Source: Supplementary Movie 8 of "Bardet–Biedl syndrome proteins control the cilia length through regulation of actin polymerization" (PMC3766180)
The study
The authors use primary kidney medullary cells from wild-type mice and mice lacking Bardet–Biedl syndrome genes (Bbs4, Bbs6) to ask whether these proteins affect the actin cytoskeleton, cell behaviour and cilia.

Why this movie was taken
It belongs to a set (Movies 7–10) in which single trypsinized cells in suspension are tested by micropipette aspiration. The set covers wild-type and Bbs4-/- cells, with or without Actin-GFP; which of these this file shows is not stated. This is a single greyscale brightfield view with no fluorescent marker visible: a rounded cell at the tip of a glass micropipette (stated inner diameter 6.5–7.5 µm). Methods: a tare pressure of 1 cm H2O positions the cell, then suction rises to a maximum of 7 cm H2O at 5.48 cm H2O/s. Images were recorded every 1.63 s for 180 s, but this file has only 28 frames, so its real frame interval is unsure. No clock or scale bar.

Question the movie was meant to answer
How does the suspended cell deform under suction over time, and how far does it extend into the pipette?

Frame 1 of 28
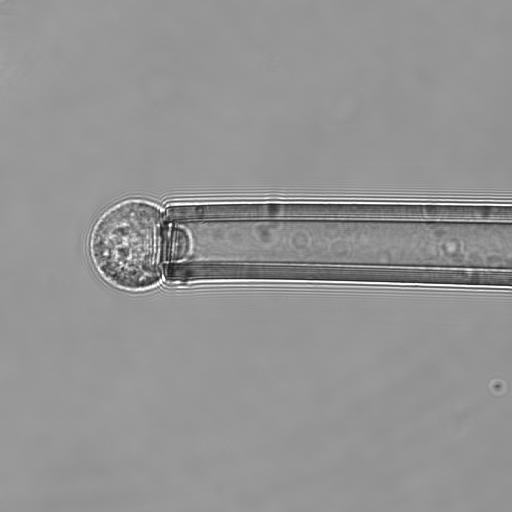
A single kidney medullary cell, detached from its substrate by trypsin, is held at a pipette mouth, and its cortex is resisting the pull. Having lost its adhesions, and with them the stress fibres that would flatten it, a suspended epithelial cell rounds up under the tension of its cortex, a thin actin–myosin II mesh tethered to the plasma membrane by linkers such as ezrin. Beneath it lie a viscoelastic cytoplasm and a stiffer nucleus. Here the free body is nearly spherical, roughly 15 µm across if the pipette bore is about 7 µm, with a smooth, unblebbed outline and granular, organelle-rich cytoplasm; the nucleus cannot be clearly distinguished.

Suction draws in cortex and cytoplasm until tension and elasticity balance it. In other cells, an immediate elastic jump is followed by slow creep as actin crosslinks and filaments turn over, so the tongue's length over time reports stiffness and viscosity, which loss of BBS proteins might alter through actin.

The cell already seals the mouth and has pushed a short, rounded tongue inside, about two-thirds of a bore diameter long. Whether the 1 cm H2O tare alone produced this, or the suction step has already begun, one frame cannot say. Nor does it reveal the genotype.

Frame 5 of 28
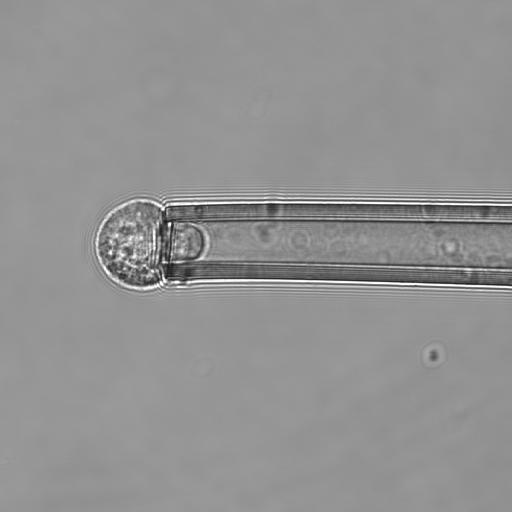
The cell is yielding to suction in a viscoelastic way, quickly at first and then more slowly. Its tongue lengthens from roughly 0.6 to just over 1.0 bore diameter, with half of that gain in the first frame step and ever smaller advances after it. At the stated rate the pressure rise takes only about a second, so frame 1 was probably caught at or before its start. The early jump probably reflects the cortical mesh stretching as pressure climbs. The slower phase fits creep, as crosslinks slip and cytoplasm flows through the actin network.

Cytoplasm follows the cortex: granular material fills the lengthening tongue, and the free body's far side moves about 1 µm toward the mouth. A companion movie of the set shows what is evidently this same cell by Actin-GFP. There actin lines the tongue right up to its tip, brightest in a cap that thickens over these frames, while an actin-poor region, perhaps the nucleus, reaches into the tongue behind it. No actin-free bleb appears, which argues against gross membrane–cortex detachment. The tongue now clearly exceeds a hemisphere, where a simple liquid drop above its critical pressure would run in; its slowing suggests that elastic resistance persists.

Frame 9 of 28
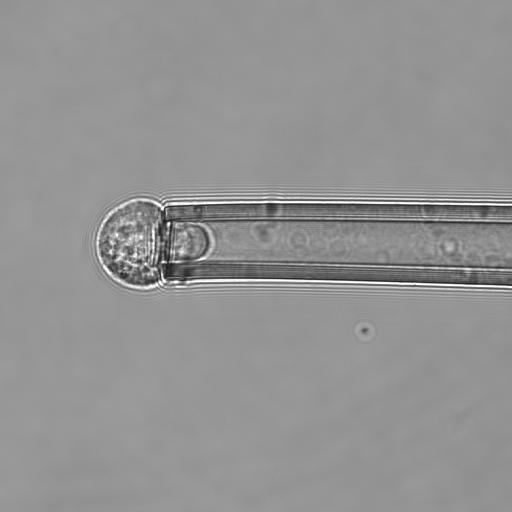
The cell has settled into slow creep: its tongue lengthens by roughly 0.14 of a bore diameter, from just over 1.0 to nearly 1.2, in small, even steps with no second jump. Under sustained suction, actin crosslinkers probably unbind and rebind while filaments turn over, letting the cortex relax and lengthen as viscous cytoplasm follows. The persistent advance tempers the earlier emphasis on elastic resistance: elasticity may slow the cell, but has not stopped it yet. A slowly decaying creep and a near-steady viscous flow cannot be told apart over so few frames.

The granular cytoplasm extends with the tongue, whose front stays smooth and rounded, so membrane and cortex probably still move together. The free body barely changes, as expected when the added tongue holds only about 2% of the cell's volume. The tongue never retracts, giving no sign of myosin contraction strong enough to overcome suction.

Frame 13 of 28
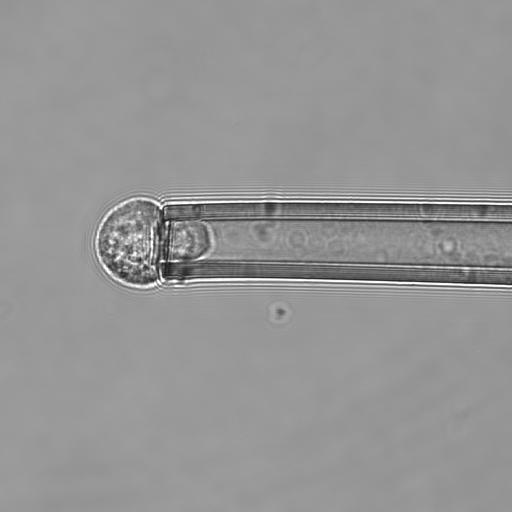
The cell's creep has almost stalled: its tongue gains only about 0.04 of a bore diameter relative to the pipette, all of it in the first two frame steps, and then shows no measurable advance at about 1.2. This favours decaying viscoelastic creep over the near-steady flow that the last note left open. If suction is still at its plateau, the stretched cortex and the crosslinked interior behind it are probably now carrying most of the load. In the companion Actin-GFP view the actin-rich cap stays bright and keeps its thickness, so fresh actin recruitment is not evident as the cause of the stall, though the label is near saturation there. Drag or adhesion at the glass remains a guess.

The tongue also changes shape while hardly lengthening. Its rounded cap becomes blunter and slightly angular, with shoulders closer to the wall, so cortex and cytoplasm are probably rearranging locally under uneven tension, or a stiff organelle lies behind the front. The labelled outline blunts too, so a focus shift is unlikely to explain all of it. The cap does not balloon into a clear bleb or retract, and the free body stays round.

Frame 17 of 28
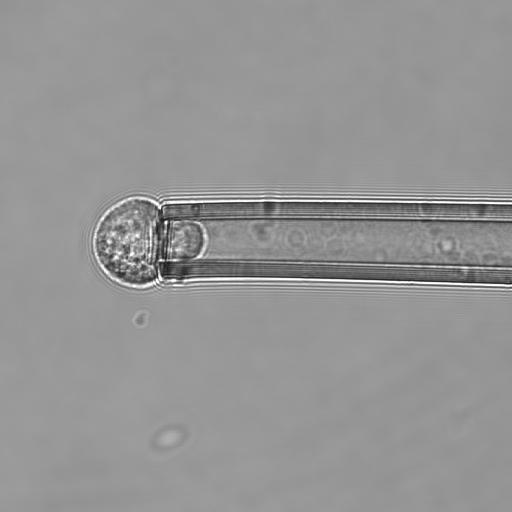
The cell has begun to pull back, probably because suction has been removed or lowered, letting the stretched cortex release stored elastic energy. Its tongue holds steady for two frame steps, then shortens most in the third and less in the fourth, by about 0.14 of a bore diameter in all, the first retraction in this movie. A second cell in the same set begins to withdraw at exactly the same frame step, which points to a timed pressure change and away from each cell contracting by itself. In chondrocytes tested with the same suction rate and imaging interval, suction is removed after 180 s and the cells partly recover (PMC3439462). If this file keeps every eighth image, about 13 s apart, this step falls at that moment. No pressure trace confirms it, and myosin II tension could add to the recoil.

Most of the tongue remains inside, as expected if crosslinks that slipped during creep recover slowly, or if some suction persists. The cap loses its angular kinks but stays flattened, fitting a cortex no longer pushed outward as hard. The free body's far side moves slightly away from the mouth and stays unblebbed.

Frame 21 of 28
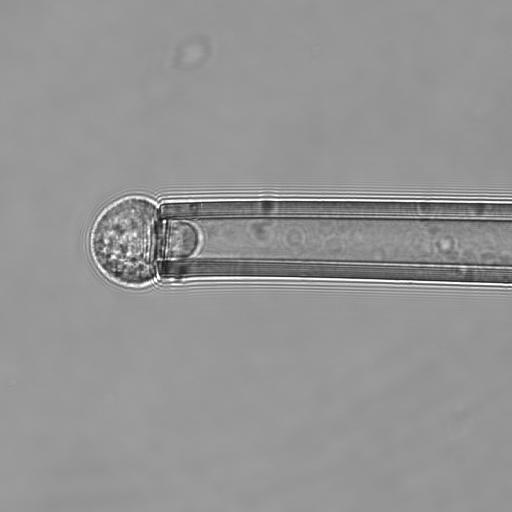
The cell keeps withdrawing at a steadily decaying rate: its tongue shortens by roughly 0.08 of a bore diameter relative to the pipette, each frame step no larger than the one before. Counting the earlier loss, the tongue is back to slightly less than its length at frame 5, so all the slow creep since then has been undone. A slowing return fits passive viscoelastic recoil after suction falls, with stretched actin mesh pulling back against viscous cytoplasm. Myosin II contraction could contribute, but nothing here requires it.

The cap is now an even dome, and its front looks smoother and less granular, as if organelles have withdrawn slightly from the tip, though focus could contribute. The free body's far side bulges outward barely measurably, as expected when so little volume returns. The front stays continuous, with no bleb, and in the companion view Actin-GFP still lines it, so membrane and cortex probably retract together.

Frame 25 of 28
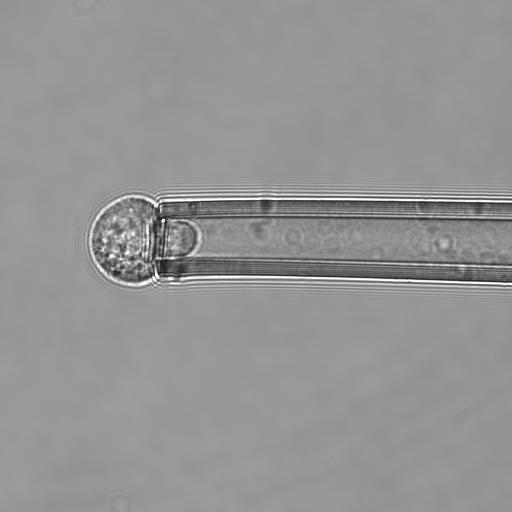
The cell has stopped recoiling and keeps a lasting tongue. Its length stays close to one bore diameter, because the tip moves only with the slight drift of the whole pipette, with no measurable creep or further withdrawal.

The tongue remains clearly longer than in frame 1. If suction was removed or returned to the small holding pressure, as the timing of the withdrawal suggests, the cell has recovered only a little over a third of the length it gained. Some stretch has then probably become lasting, as crosslinks slipped and filaments turned over during creep and the actin network reset its unstressed shape. Chondrocytes in a similar test also recover only partly (PMC3439462). Remaining suction balanced by cortical tension, or adhesion to the glass, could also hold the tongue in place.

The cap stays an even dome and the free body stays round and granular. Neither shows a bleb, so the cortex probably remains attached to the membrane.

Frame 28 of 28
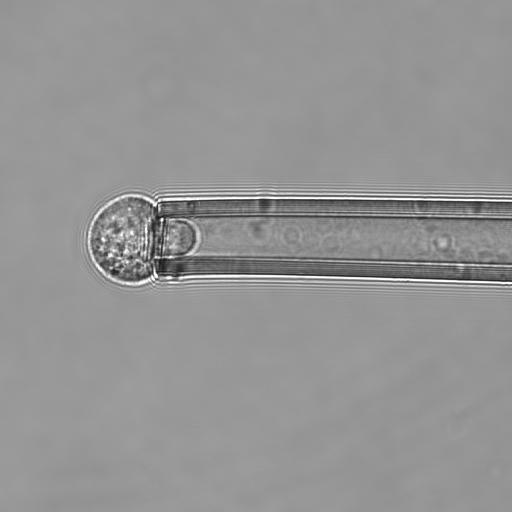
The cell keeps its residual tongue to the end of the movie. The tongue stays at about one bore diameter, and the small shift of its tip follows the drift of the pipette. The granules in the free body keep broadly the same arrangement, so there is no sign of bulk cytoplasm still moving through the mouth. The even dome and unblebbed body again suggest that cortex and membrane remain attached.

The longer plateau makes it less likely that the recoil had only paused. Over the whole movie, the cell extended quickly, crept to about 1.2 bore diameters, partly withdrew and then stabilised. That course fits a viscoelastic cell whose actin cortex probably bears much of the load: part of its deformation was stored and returned when suction probably ended, and part became lasting. It does not fit a simple liquid drop running in under suction. Without a pressure record, certain frame timing or known genotype, the movie cannot exclude a myosin II contribution to the recoil, yield a stiffness, or show a BBS effect.

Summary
A suspended kidney cell resists suction with its tensed actin–myosin cortex, backed by a viscoelastic cytoplasm; its tongue shows how stretch, slippage and recoil follow the load. In frame 1 a short tongue, about 0.6 of a bore diameter, is already inside. The cell yields quickly over the next frame steps, reaching just over 1.0 by frame 5, then creeps to nearly 1.2 by frame 9 and stalls by frame 11. Granular cytoplasm follows the cortex throughout. After frame 15 the cell withdraws, fast and then slowly, and holds at about 1.0 from frame 21 to frame 28. The early jump is probably elastic stretch, and the creep is probably actin crosslinks slipping and filaments turning over. The withdrawal is probably passive recoil after suction was removed: a second cell of the set withdraws at the same frame step, and a published chondrocyte study with the same suction rate and imaging interval removes suction after 180 s and follows recovery for another 180 s (PMC3439462). On that reading, frames are about 13 s apart and the movie lasts nearly 6 minutes, although no clock confirms it. The companion Actin-GFP movie evidently shows this same cell, so it carries the label.

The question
The movie answers this largely. The cell deforms as a viscoelastic body: it jumps early (frames 1–5), creeps at a falling rate (frames 5–11), stalls (frames 11–15), partly recoils (frames 15–21) and stabilises (frames 21–28). Its greatest extension is about 1.2 bore diameters, around frames 11–15, or roughly 8–9 µm with the stated pipette; its final extension is about one bore, or roughly 7 µm. It recovers only a little over a third of the length gained. The tongue exceeds a hemisphere early, yet the cell never runs in, which argues against a simple liquid drop at full suction. Uncertain timing and missing pressure prevent a firm stiffness or viscosity. One cell of unstated genotype cannot show a BBS effect, and Actin-GFP itself can alter cell mechanics, as reported in chondrocytes (PMC3439462).

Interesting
First, the cell keeps a tongue of about one bore diameter after its recoil ends (frames 21–28). Remodelling of the actin network during creep could make the stretch lasting, but remaining suction or adhesion to glass could do the same; confidence is moderate to low. Recording pressure, and repeating with a filament stabiliser, blebbistatin or coated pipettes, would separate these.

Second, the tongue's cap becomes blunt and angular by frame 13, loses its kinks as retraction starts and is an even dome by frame 21. Uneven cortical tension or a stiff body behind the front could cause this; in the Actin-GFP view an actin-poor region, perhaps the nucleus, lies just behind an actin-rich cap. Confidence is low to moderate. A nuclear label would test whether the nucleus enters the tongue and limits creep.

Third, no separate bleb appears, and Actin-GFP lines the tip throughout, whereas chondrocytes often lose cortical actin or bleb at the leading edge under suction (PMC3439462). Linkers such as ezrin probably hold membrane to cortex here. Confidence is moderate, since small or brief detachments could be missed. Labelling membrane and actin separately, then raising suction with or without an ezrin inhibitor, in both genotypes, would test this and any role for BBS proteins.

